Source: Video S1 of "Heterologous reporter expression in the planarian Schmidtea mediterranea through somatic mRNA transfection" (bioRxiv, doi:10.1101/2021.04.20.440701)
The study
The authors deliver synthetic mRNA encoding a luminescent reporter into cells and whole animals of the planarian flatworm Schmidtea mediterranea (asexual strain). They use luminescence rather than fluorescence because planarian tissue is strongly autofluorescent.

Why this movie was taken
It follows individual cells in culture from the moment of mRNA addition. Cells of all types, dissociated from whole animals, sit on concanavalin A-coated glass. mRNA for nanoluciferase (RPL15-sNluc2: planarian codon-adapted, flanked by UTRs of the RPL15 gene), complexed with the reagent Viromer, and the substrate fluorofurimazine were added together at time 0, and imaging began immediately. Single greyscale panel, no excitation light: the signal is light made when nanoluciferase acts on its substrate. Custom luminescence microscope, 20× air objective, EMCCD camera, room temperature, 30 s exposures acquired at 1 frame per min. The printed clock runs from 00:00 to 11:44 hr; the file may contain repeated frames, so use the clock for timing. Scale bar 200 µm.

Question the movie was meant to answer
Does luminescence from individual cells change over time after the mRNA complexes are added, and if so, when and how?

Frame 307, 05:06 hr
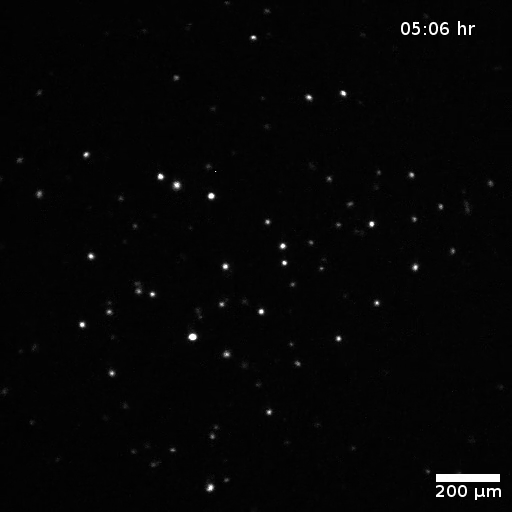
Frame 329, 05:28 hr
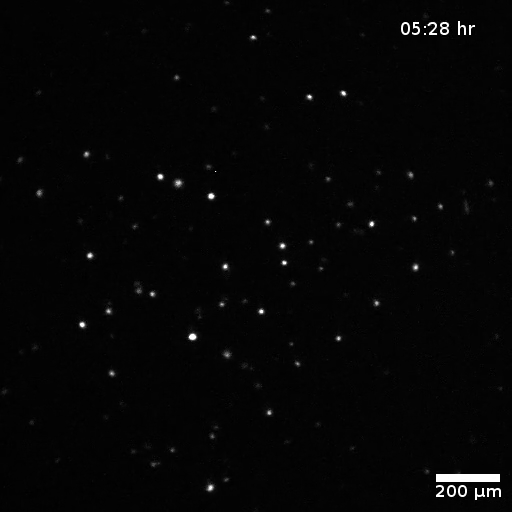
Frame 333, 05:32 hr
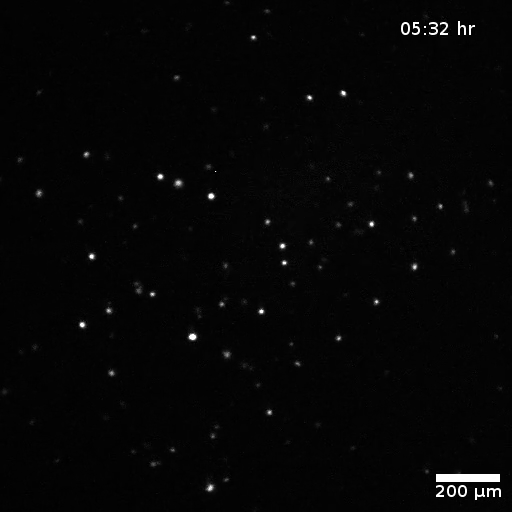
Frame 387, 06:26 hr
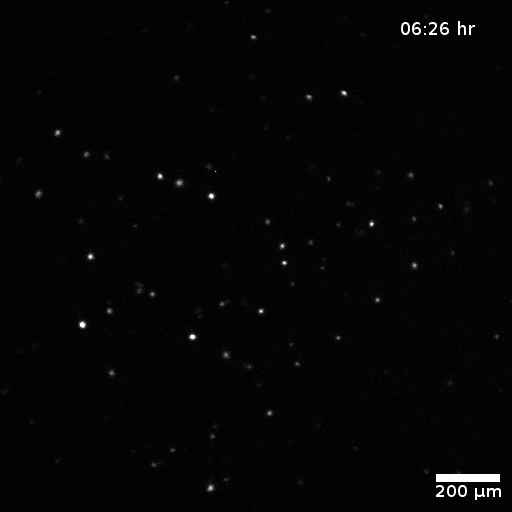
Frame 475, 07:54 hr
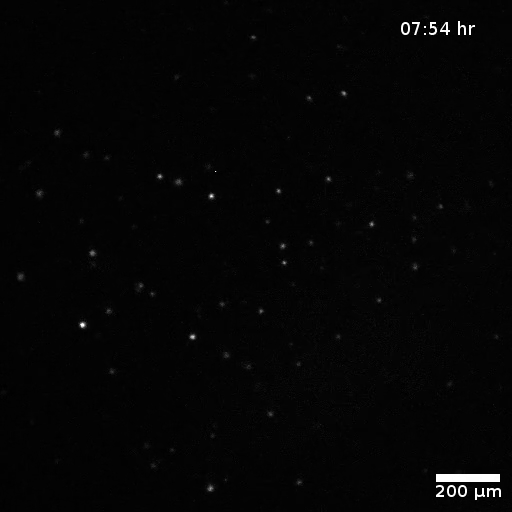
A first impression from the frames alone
A cell brightens against the field-wide decline for an hour or more, then ruptures. Seen: this cell is moderate at 04:20 to 05:00, clearly stronger at 06:02 to 06:26 while most others dim, is still intense at 07:54, falls to about a seventh at 08:02, and a large haze appears at its place at 08:12. Inference: a slowly failing membrane could admit more substrate, or lose export of it, and so raise light before it breaks. If so, rising light can be an early sign of membrane failure rather than translation. Continued late translation followed by unrelated death is the alternative, and this is one cell; the bottom cell faded before its 07:50 cloud, so it is not a general rule.

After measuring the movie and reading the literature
Cell re-brightened, faded 100 minutes, then vanished
One planarian cell making a light-producing enzyme brightened a second time while nearly all others dimmed, but it had been fading again for 100 minutes when it vanished, and the large glowing cloud seen ten minutes later probably came from elsewhere; whether the second rise and the loss are linked is untested.

The first reader saw a cell brighten against the field-wide decline and then rupture, and suggested that a failing membrane had raised its light.

The second rise is real in this one cell. It lit up at about 1.7 h, reached a plateau, dipped near 05:00 and peaked at 06:20. The core is clipped, but the largely unclipped wings nearly doubled, while 52 of 53 other isolated cells did not rise. The cell disappeared between 08:00 and 08:02.

The proposed order of events is wrong, because the cell had been dimming for 100 minutes when it was lost, though somewhat more slowly than its neighbours. In three bursts that I could tie to a cell, light was falling beforehand in all three; the bottom cell fell slightly more slowly than the field.

Second rises are not unique: by one criterion, 7 of 76 isolated bright cells show one, and four of these simply faded. The paper reports new transfections throughout imaging, so a second delivery is the plainest explanation. It is inferred, and the abrupt steps in some traces fit it poorly. A result against my reading must be stated: three of the seven were later lost quickly, compared with three of 69 others (p=0.009; p=0.048 without the target; p=0.29 with a stricter criterion). The test was devised after seeing the data and the numbers are small, but a link between second rise and loss remains open. Membrane failure, loosening from the glass and attachment of another luminous object could all produce it.

The large haze at 08:12 is probably not this cell's. The two clouds that I could follow drifted up-right and broadened to 51-57 pixels in two minutes; this haze is already that broad when first seen, so its source lay lower-left. It overlaps the site, and I did not find the source. At 08:02 itself only a faint cloud is centred on the cell.

That faint cloud is the most interesting detail. In three of three identified bursts the cloud gave about 11-16 times the cell's prior light, consistent with substrate access limiting light in intact cells, a principle known for firefly luciferase. Here the ratio was about 1. A membrane already open to substrate predicts this, and so does a cell that detached.

The paper reports bursts, and its Fig 4I trace turns up slightly before one, without comment. I found no description of second rises. Needed tests: unclipped traces at every minute, a membrane-impermeant dye, and a translation inhibitor at 5 h.

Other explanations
1. Slowly failing membrane lets in more substrate before loss (first reader): about 17%. For: the excess loss among second-risers above; step-like rise; weak cloud at loss (about 1.1 times its clipped prior light, against about 11, 14 and 16 times in 3 identified bursts); Fig 4I, one other cell, upturns from about 0.20 to 0.25 in the 20-30 min before bursting (read by eye); the bottom cell fell slightly more slowly than the field in its last 30 min (x0.84 against 0.79, IQR 0.76-0.82). Against: 100 min of decline after the peak; 4 of 7 second-risers not lost; 0 of 3 bursts rose.
2. Change of position, height or adhesion, or a second luminous object attaching: about 25%. It would explain steps and later cloudless loss together (detachment). Against: width did not shrink and the target's centroid stayed within about 1 px.
3. Gain, display or clipping artefact: under 5%; other cells fell meanwhile and the wing light rose.
4. Material from neighbour 69, gone at frame 299, 45 px away, as the rise begins: about 5%; it faded over about 15 min without a time-locked cloud.
Separate question, rupture or detachment at 08:02: about 50:50. A round cloud with a declining profile suggests a small burst; 2% or less left behind (bursts leave roughly 10-50% at first and then fade) suggests detachment. Cells 42 and 69 were lost with no time-locked cloud, though the control for 42 was noisy (1,537 +/- 5,336).

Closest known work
Nearest: the source preprint (opened): same movie; reports bursts, late transfection and decay. Left as new: second rises in 7 of 76 cells, and the weak cloud at this cell's loss. PMC4169511 (opened): model of multi-lipoplex mRNA delivery, a second Poisson process is needed for the expression spread; same principle of several deliveries per cell, no second rise or loss in the passages read. PMC4161938 (opened): cites 7-70 times more firefly luciferase light from lysed than intact cells; same principle as the burst flash, different enzyme and substrate. PMC9971864 (opened): NanoLuc mRNA in planarian cells; no single-cell time course in the passages read. Seen in search only: PMC6288153, PMC7851486.

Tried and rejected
Rejected: the 08:12 haze as the target's (breadth and drift disagree); the left-edge spot as its source (it persists); field-wide gain or focus change; absolute rise before burst (0 of 3). Withdrawn from my first draft: that the loss was unrelated to the second rise, and that burst cells fell at or below the field trend (the bottom cell fell slightly more slowly). Not resolved: sources of the frame 577 and 705 clouds; rupture or detachment. Limits: every second frame only, 8-bit, clipped, compressed, so ratios are approximate (clipping makes the target's true cloud ratio smaller). The isolated-cell set excludes crowded and edge cells, including cell 21's neighbourhood and the bottom cell. Literature search covered open papers only.

